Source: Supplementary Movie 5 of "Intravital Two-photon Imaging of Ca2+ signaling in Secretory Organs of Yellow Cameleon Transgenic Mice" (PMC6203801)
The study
The authors use transgenic mice carrying the genetically encoded calcium indicator YC3.60 and two-photon microscopy to follow intracellular calcium in the pancreas, salivary gland and lacrimal gland, both in isolated organs and in living animals.

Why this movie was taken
It is part of the ex vivo tests of the indicator. A lacrimal gland dissected from a YC3.60 mouse is perfused with saline and given the calcium ionophore ionomycin (10 µM, applied for 4 min); the on-screen word "Ionomycin" refers to this drug. In this gland the paper places the probe in stellate myoepithelial cells, which cover the basal surface of the acinar cells. Single panel: pseudo-colour shows the YFP/CFP FRET ratio, which rises with calcium (colour bar 0.6 blue to 1.8 dark red). Images were taken at about 1 per second, to at most 10 µm below the gland surface. The printed clock runs from about 10 s to about 6 min 17 s. Scale bar 50 µm.

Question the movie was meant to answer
Does the FRET ratio in lacrimal gland cells change with ionomycin, and if so when, where and with what time course?

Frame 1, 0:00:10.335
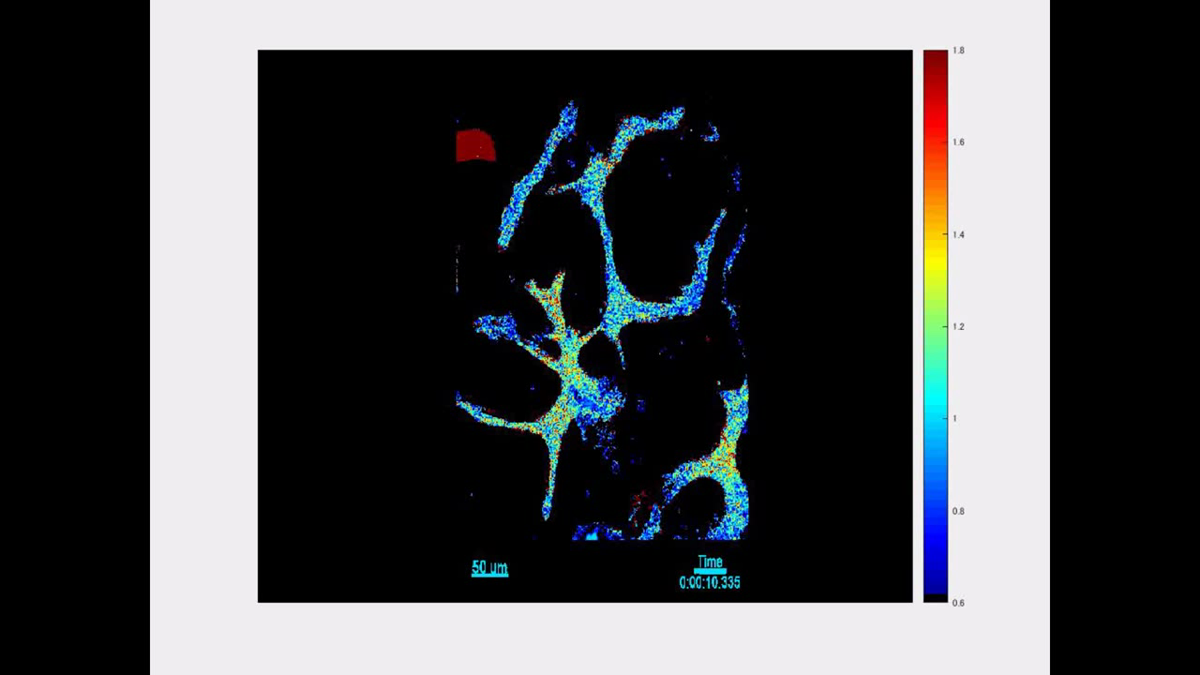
The lacrimal gland is at rest, with its myoepithelial cells at low to moderate calcium and no drug label on screen yet. These stellate cells send tapering, branching processes over the basal surface of the acini. The rounded dark spaces they frame are probably acini, whose secretory cells give little usable probe signal here. By the printed bar the largest space is about 120 by 240 µm, and the cell bodies about 30 µm. That is large beside the 10 to 15 µm bodies reported for lacrimal myoepithelial cells (PMC6028591), so either a space holds several acini or the bar overstates size.

In other work, myoepithelial cells carry smooth-muscle-type actin. Signals acting through receptors raise their calcium, calmodulin probably activates myosin light-chain kinase as in smooth muscle, and the cells contract, which is thought to squeeze or brace the acini and help tear fluid move into the ducts. Ionomycin bypasses those receptors by carrying calcium across the plasma membrane and out of internal stores, so it tests whether YC3.60 reports a forced rise, not whether the physiological pathway works.

Most cells in the upper network sit at a ratio of about 0.8 to 1.1. The many-armed cell at the centre-left and the one at the lower right edge run higher, with patches around 1.2 to 1.4. They may have higher resting calcium, but pixel noise and differences in probe signal or depth could contribute. The flat, saturated patch at the upper left lacks cell structure and is probably not a calcium response.

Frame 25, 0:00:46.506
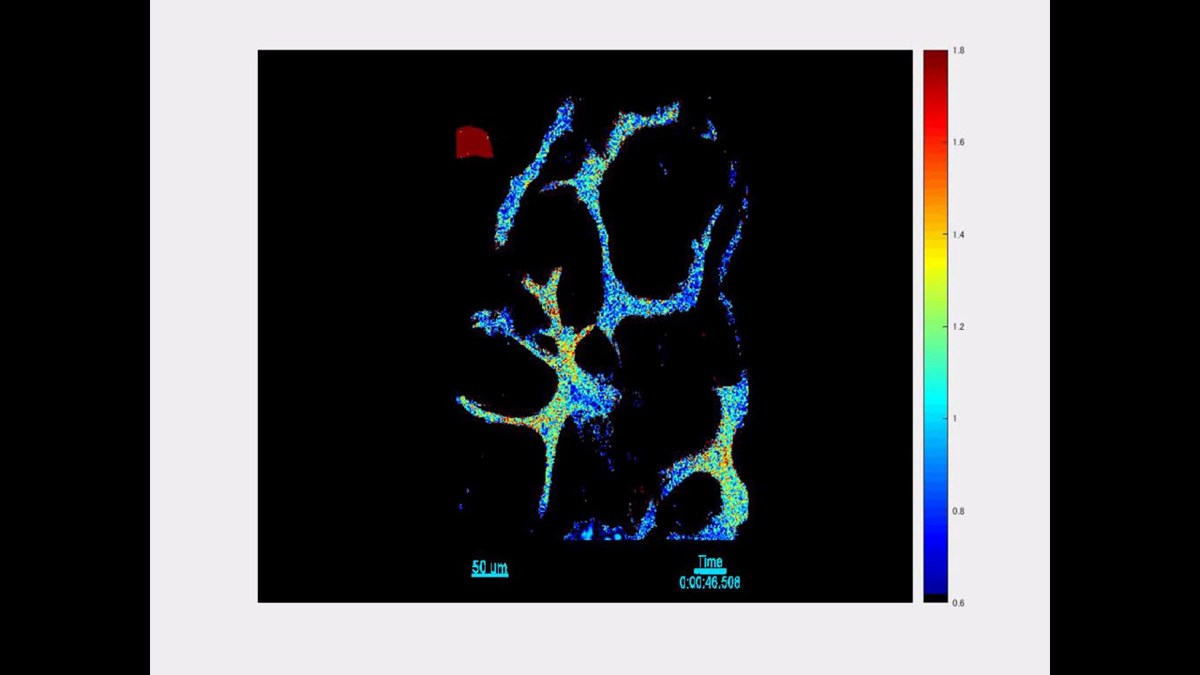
The gland is still in its baseline period, with no drug label, and most myoepithelial cells hold steady calcium: the upper network stays near 0.8 to 1.1. The cell at the lower right edge may be less quiet. The ratio at its branch point rises to roughly 1.4 to 1.6 at about 21 to 26 s, then eases back by about 31 s, while the upper cells do not follow. That local timing argues against a field-wide brightness change, though noise or a small focus shift could contribute. If real, it is probably a brief spontaneous release from internal stores, perhaps through IP3 receptors, with pumps then clearing the calcium.

The many-armed centre-left cell remains higher than the upper network, with only patchy fluctuation. Its persistence makes single-frame noise a poor explanation, but probe or depth differences remain possible. No process clearly shortens, so there is no sign of contraction.

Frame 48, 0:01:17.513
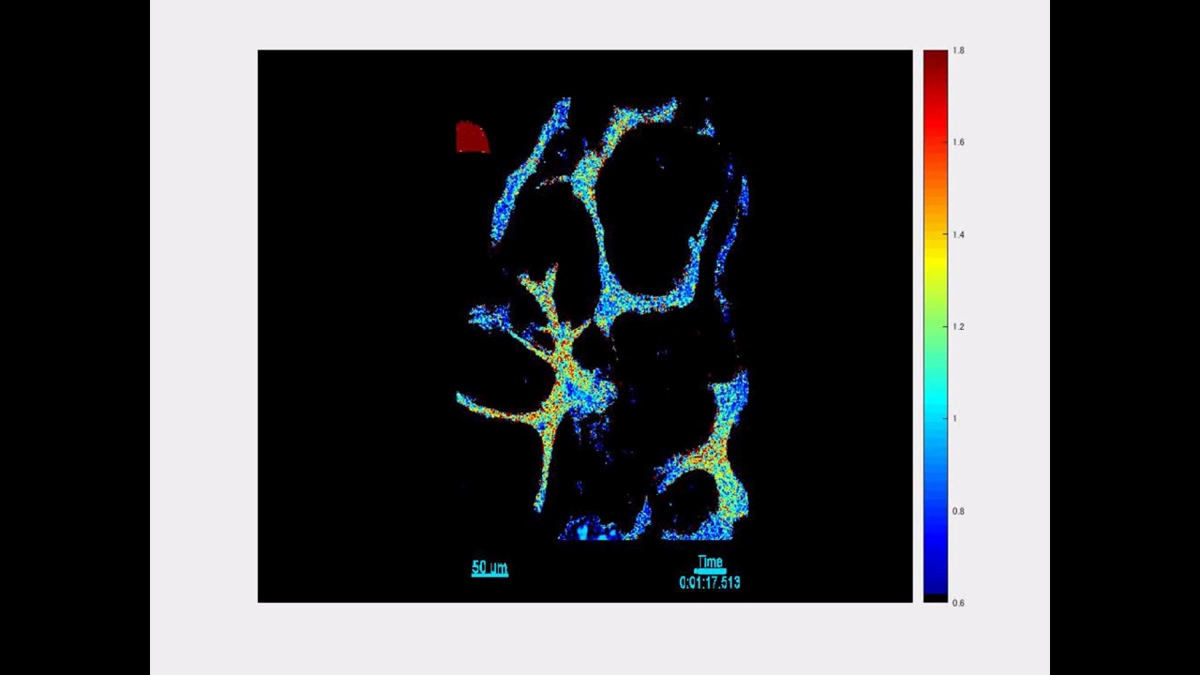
The gland is still at baseline, with no drug label, and its myoepithelial cells hold calcium within a narrow range. Most of the upper network stays near 0.8 to 1.1. Calcium in the upper cell body creeps from about 1.05 to 1.13 by 1:12 to 1:17, a small but consistent change, too slight to call a response.

The cells that started warm keep fluctuating without the drug. The lower-right branch point cools to about 1.2 by 1:02, then rises again to about 1.3 by 1:12 to 1:17, so the stronger rise at 21 to 26 s was a separate, brief event. The left arm of the many-armed centre-left cell also warms, from about 1.1 near 1:02 to 1.3 by 1:17. These are probably spontaneous calcium releases or small shifts between entry and removal, and they set the background against which any drug effect must be judged.

The whole network shifts a few micrometres together, while distances between branch points hold within about 1%. That is tissue drift, not contraction, which should draw processes toward their cell bodies.

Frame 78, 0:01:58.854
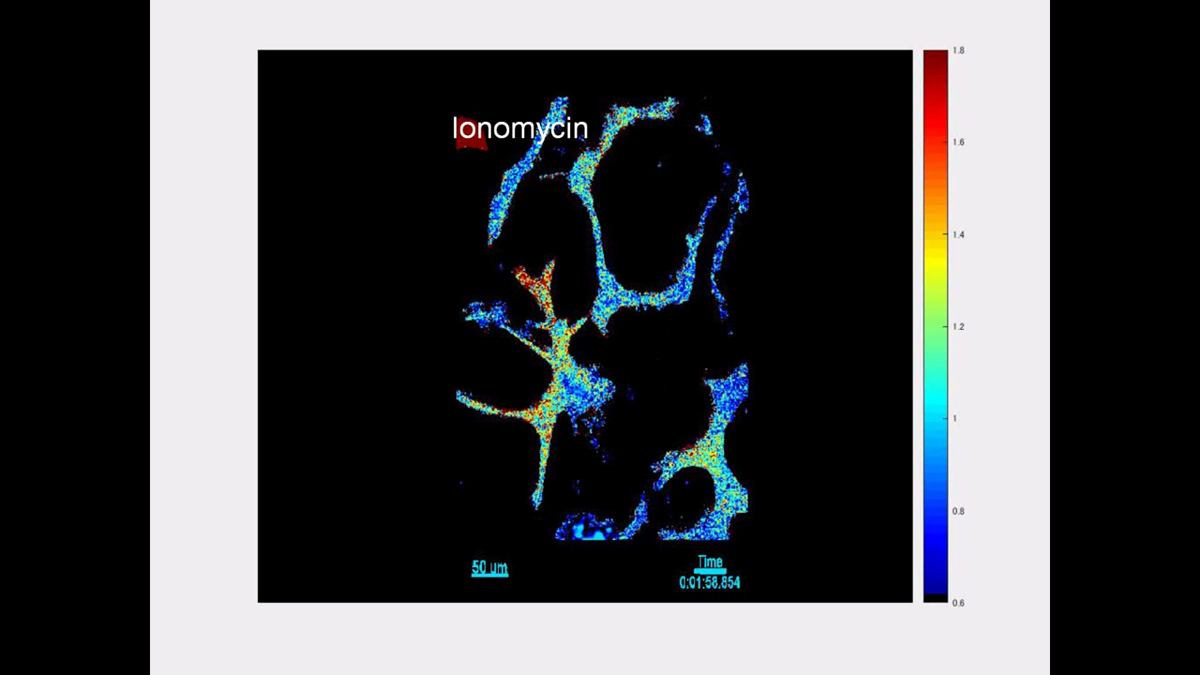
The first candidate ionomycin response is a local calcium rise in one myoepithelial process. The drug label appears between 1:43 and 1:48. At 1:48 the forked end of the centre-left cell's upper arm is still near its earlier level, but by 1:58 much of it reads about 1.5 to 1.8. The branch point at the base of its lower-left arm is also patchily raised, less convincingly given its warm baseline, while the cell's centre stays near 1.1 to 1.4.

The upper network remains near 0.8 to 1.1 and the lower-right cell shows no rise, so this is not a field-wide optical change. The drug has probably only begun to reach the tissue. A thin process has much membrane for its volume, so calcium entering there would build up quickly; earlier drug arrival at that spot could do the same. A spontaneous local release is still possible until the rise persists or spreads. No process clearly shortens.

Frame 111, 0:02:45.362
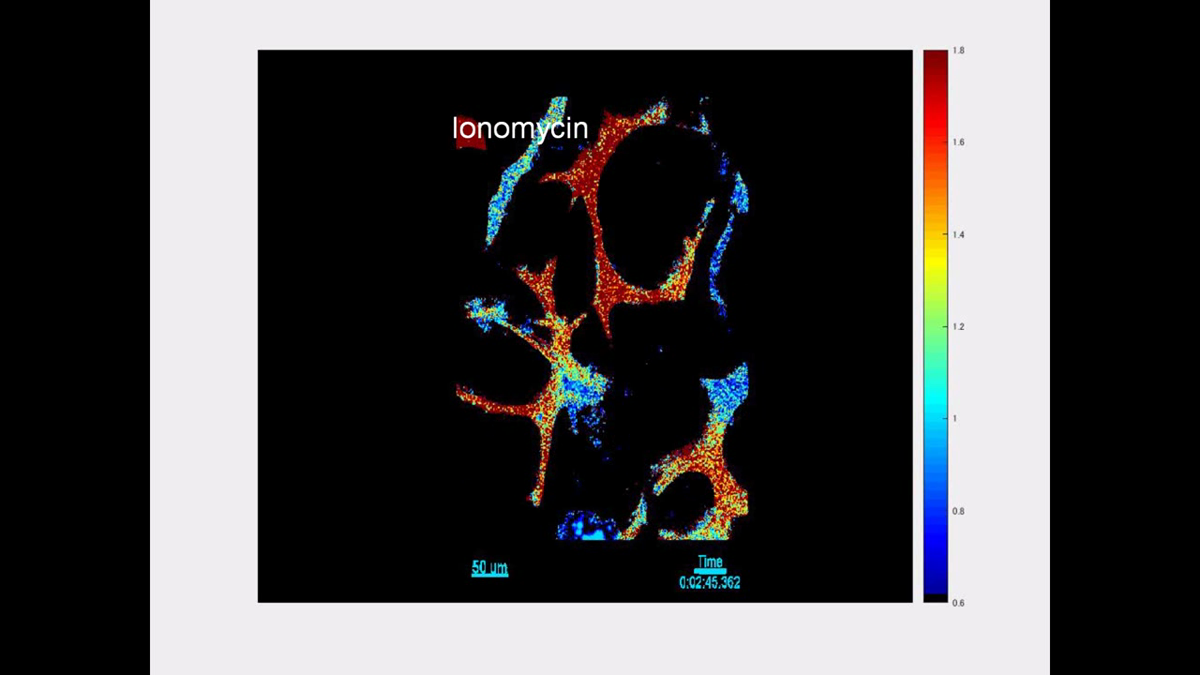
The myoepithelial cells now mount a broad calcium rise, making ionomycin the likely cause, and the upper cell starts to contract. Its body warms slightly by 2:14 to 2:19, then climbs steeply. The body and connecting process are half-way up by about 2:24, the lower branch point by 2:29 and the bend of the right-hand arm by 2:40, while the arm's tip is still near 1.1 at 2:45. Much of the cell is then at the top of the scale. The climb suggests that ionophore-driven entry and store leak have overwhelmed the pumps, and the order suggests calcium relayed outward from the body, though later loading of the arm is possible.

From about 2:29 the upper cell's branch points draw together. By 2:45 its processes are 6 to 8% shorter and the loop around the large space about 12% smaller, after holding within 1% before. The centre-left cell's arms keep their length, so drift does not explain this. It probably reflects calcium-driven actin-myosin tension; oxytocin likewise shrinks mouse lacrimal acini by about 20% in area (PMC6028591). Between 2:34 and 2:40 the fine contact between the upper and centre-left cells opens, probably pulled apart or out of the plane.

The centre-left arms and lower-right cell rise more gradually, to about 1.5 to 1.8. The forked arm had eased before climbing again, so its earlier rise may have been partly spontaneous. The pale mass beside the centre-left cell and the far-right strand stay low.

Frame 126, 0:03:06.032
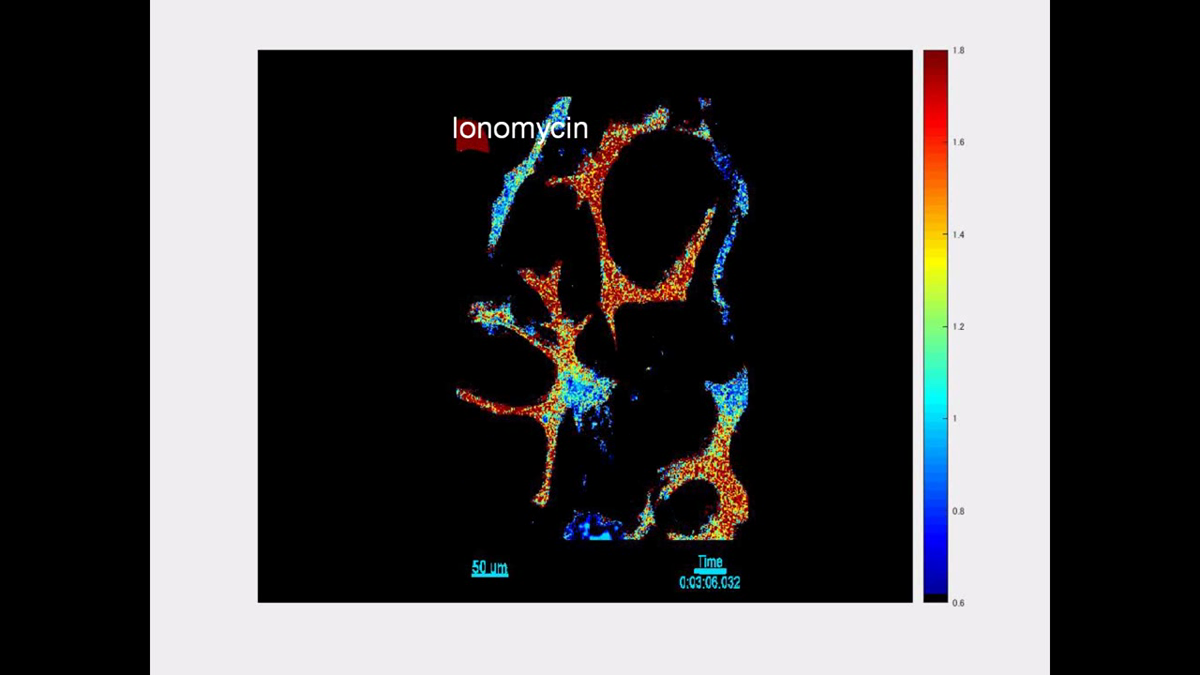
The upper myoepithelial cell passes its calcium peak while later-responding regions catch up, and its contraction deepens. Its body and left-hand processes stay near the top of the scale until about 2:50, then ease to roughly 1.5 to 1.7 by 3:06. The right-hand arm, meanwhile, climbs almost to its tip, and the lower-right cell reaches about 1.6 to 1.8. These opposite trends argue against bleaching or a field-wide optical change.

By about 3:00 to 3:06 the upper cell's processes are 11 to 12% shorter than at rest and the loop around its space about 17% smaller. Shortening thus continues as calcium begins to fall, as expected if tension follows myosin activation with a delay. The lower-right cell's arch also draws in over the space it borders, while the centre-left cell's arms hardly shorten despite their raised calcium. A tilt of the loop in this single plane could add to the effect.

With the drug label still on, the partial calcium fall is probably a shift from store release plus entry toward a plateau, as stores empty and plasma-membrane pumps and mitochondria work against continuing entry. The late arm suggests spread of calcium from the cell body or slower drug access.

The patch at the end of the centre-left cell's upper-left arm also warms, to about 1.3, but the pale mass and outer strands remain low.

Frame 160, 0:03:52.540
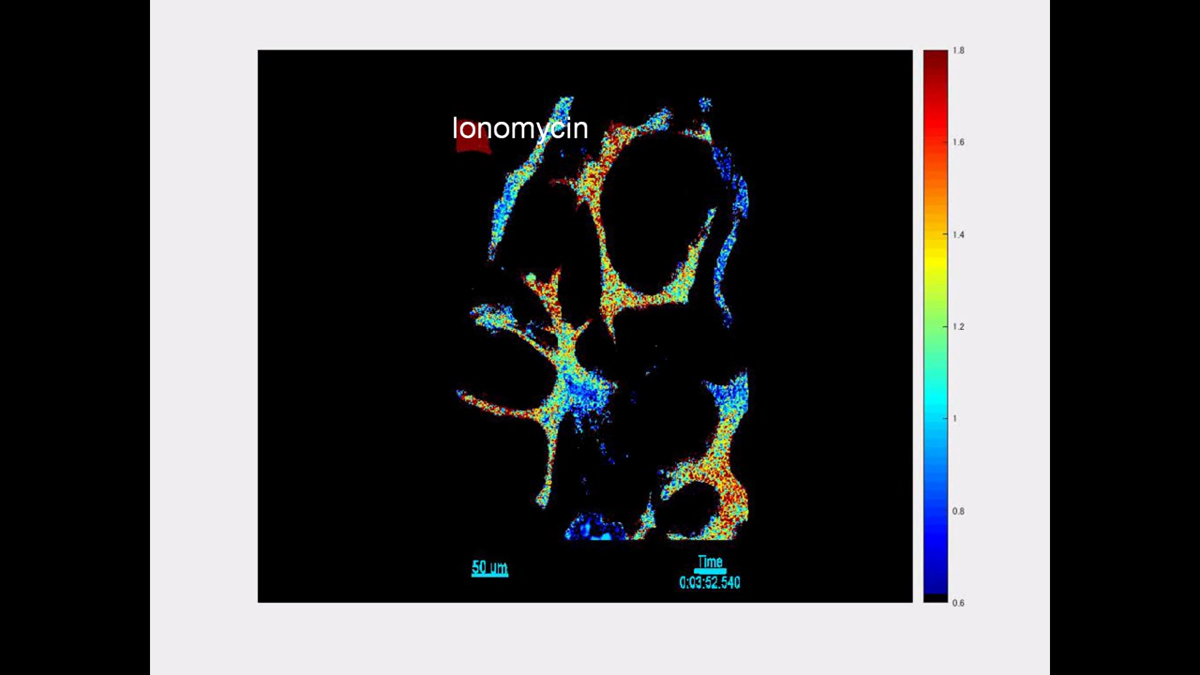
The myoepithelial cells are lowering their calcium while the ionomycin label is still on, so this decline is not drug washout. The upper network falls most quickly between about 3:11 and 3:26, then more slowly, reaching roughly 1.2 to 1.5 by 3:52, still above its resting 0.8 to 1.1. Emptying stores probably add less calcium, while plasma-membrane pumps and perhaps sodium-calcium exchange remove it against continuing entry.

The upper cell relaxes only partly as its calcium falls. Its processes lengthen from 11 to 12% below resting length to about 7 to 8% below, and the loop around its space recovers from about 17% to 14% smaller. This partial reversal in step with calcium favours active contraction over drift, and the remaining shortening fits calcium that is still raised.

Recovery is uneven. The upper cell's right-hand arm, among the last places to rise, is among the first to fall, with its tip back near 1.0 to 1.2. Late drug arrival alone would predict a late fall, so local entry and extrusion probably differ too. The centre-left cell's middle drops to about 1.1 to 1.4 and its lower arm also falls, whereas its forked and left arms stay near 1.6 and the lower-right branch point near 1.4.

The outer strands change little, which argues against a field-wide optical drift, though some bleaching could contribute.

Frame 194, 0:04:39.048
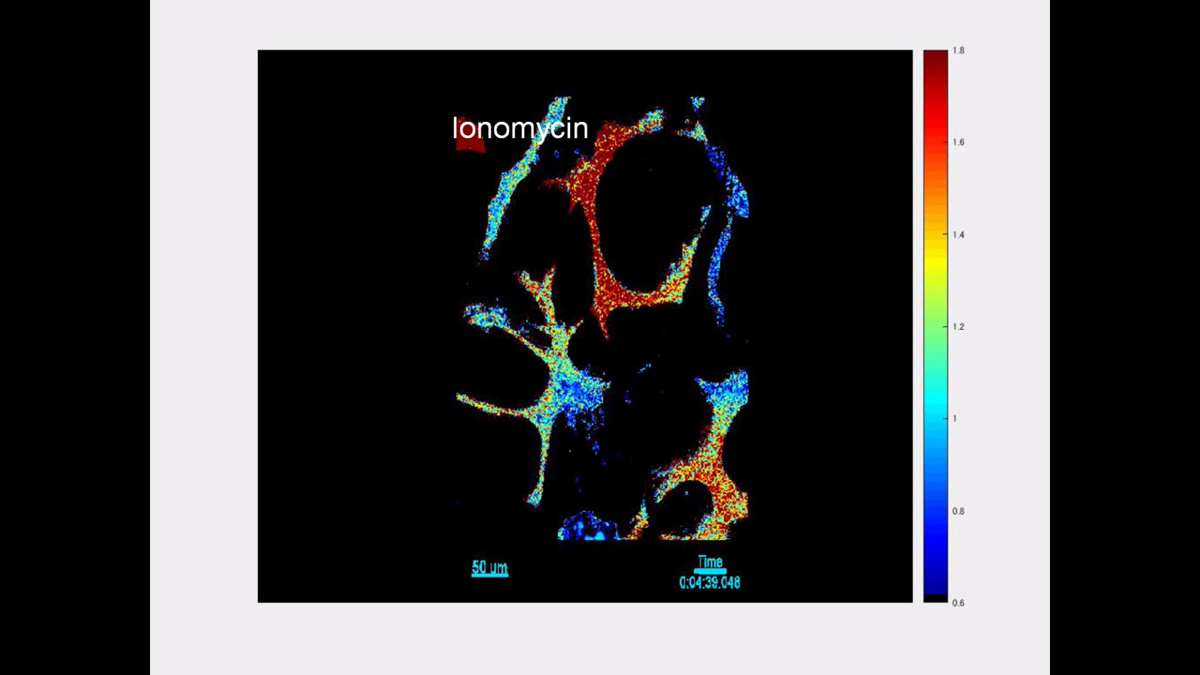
The upper myoepithelial cell starts a second large calcium rise while the ionomycin label remains on. Its body warms between about 3:57 and 4:08, the connecting process and lower branch point follow by 4:13, and by 4:28 to 4:39 most of this stretch reads about 1.7 to 1.8, at the scale limit. This revises my plateau explanation: calcium entry or release again outpaces removal in this cell. Continued ionophore or store-operated entry is probably involved, with partly refilled stores releasing again or overloaded pumps and mitochondria faltering. The movie cannot separate these.

The right-hand arm warms near its bend, but its tip stays near 0.9 to 1.0, so calcium is either not spreading freely or being removed faster there. The centre-left cell's forked arm falls to about 1.5, and its middle and lower arm settle near 1.1 to 1.3, close to rest, while the lower-right branch point rises modestly to about 1.6. These differing trends argue against a shared optical change.

The upper cell keeps the shortening left from its first response, with processes 6 to 8% below resting length and the loop about 14% smaller. It tightens little, if at all, by 4:39, although calcium in the body is already near the scale limit. The first rise was followed by shortening within about 15 s, so coupling looks slower this time, perhaps because the arm has not yet filled.

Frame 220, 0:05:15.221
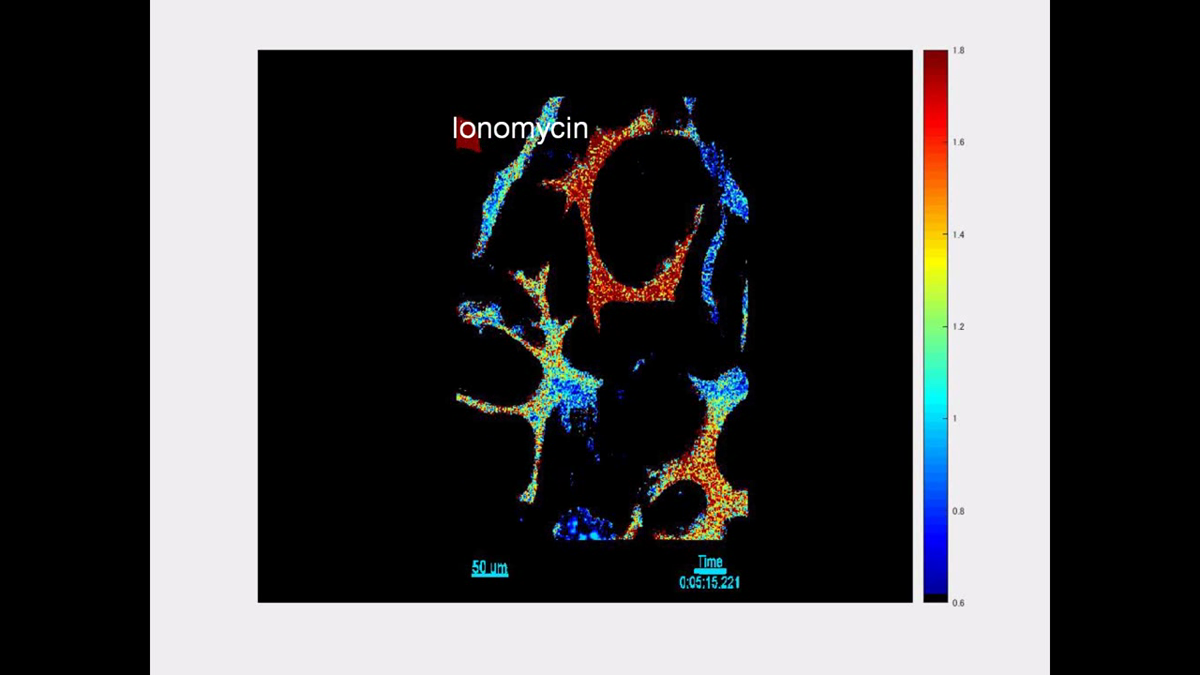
The upper myoepithelial cell sustains its second calcium rise while the rise extends into its right-hand arm, and it contracts again. The arm's middle warms by 4:49, and by 4:54 to 5:15 most of it reads about 1.6 to 1.8, with only the tip lower. The body meanwhile eases slightly from saturation. The outer arm was therefore delayed rather than isolated, correcting my suggestion of local containment.

The process between body and lower branch point shortens from about 8 to 15% below resting length, and the loop around the space from about 14 to 20% smaller. The centre-left cell drifts with the tissue without shortening, so the change belongs to the upper cell. Calcium-driven myosin tension is the likely cause, though acinar shrinkage through fluid secretion could also draw the loop in.

The arm also lagged in the first rise. A repeated lag with the drug already present makes slow drug arrival a weaker explanation, and favours calcium spreading from the body, probably relayed by store release or entry and slowed by pumps and buffers. Independent, slower loading of the arm remains possible.

The centre-left cell's middle rises only slightly, to about 1.2 to 1.4, and the lower-right branch point stays near 1.5 to 1.6, so the cells keep different balances of entry and removal.

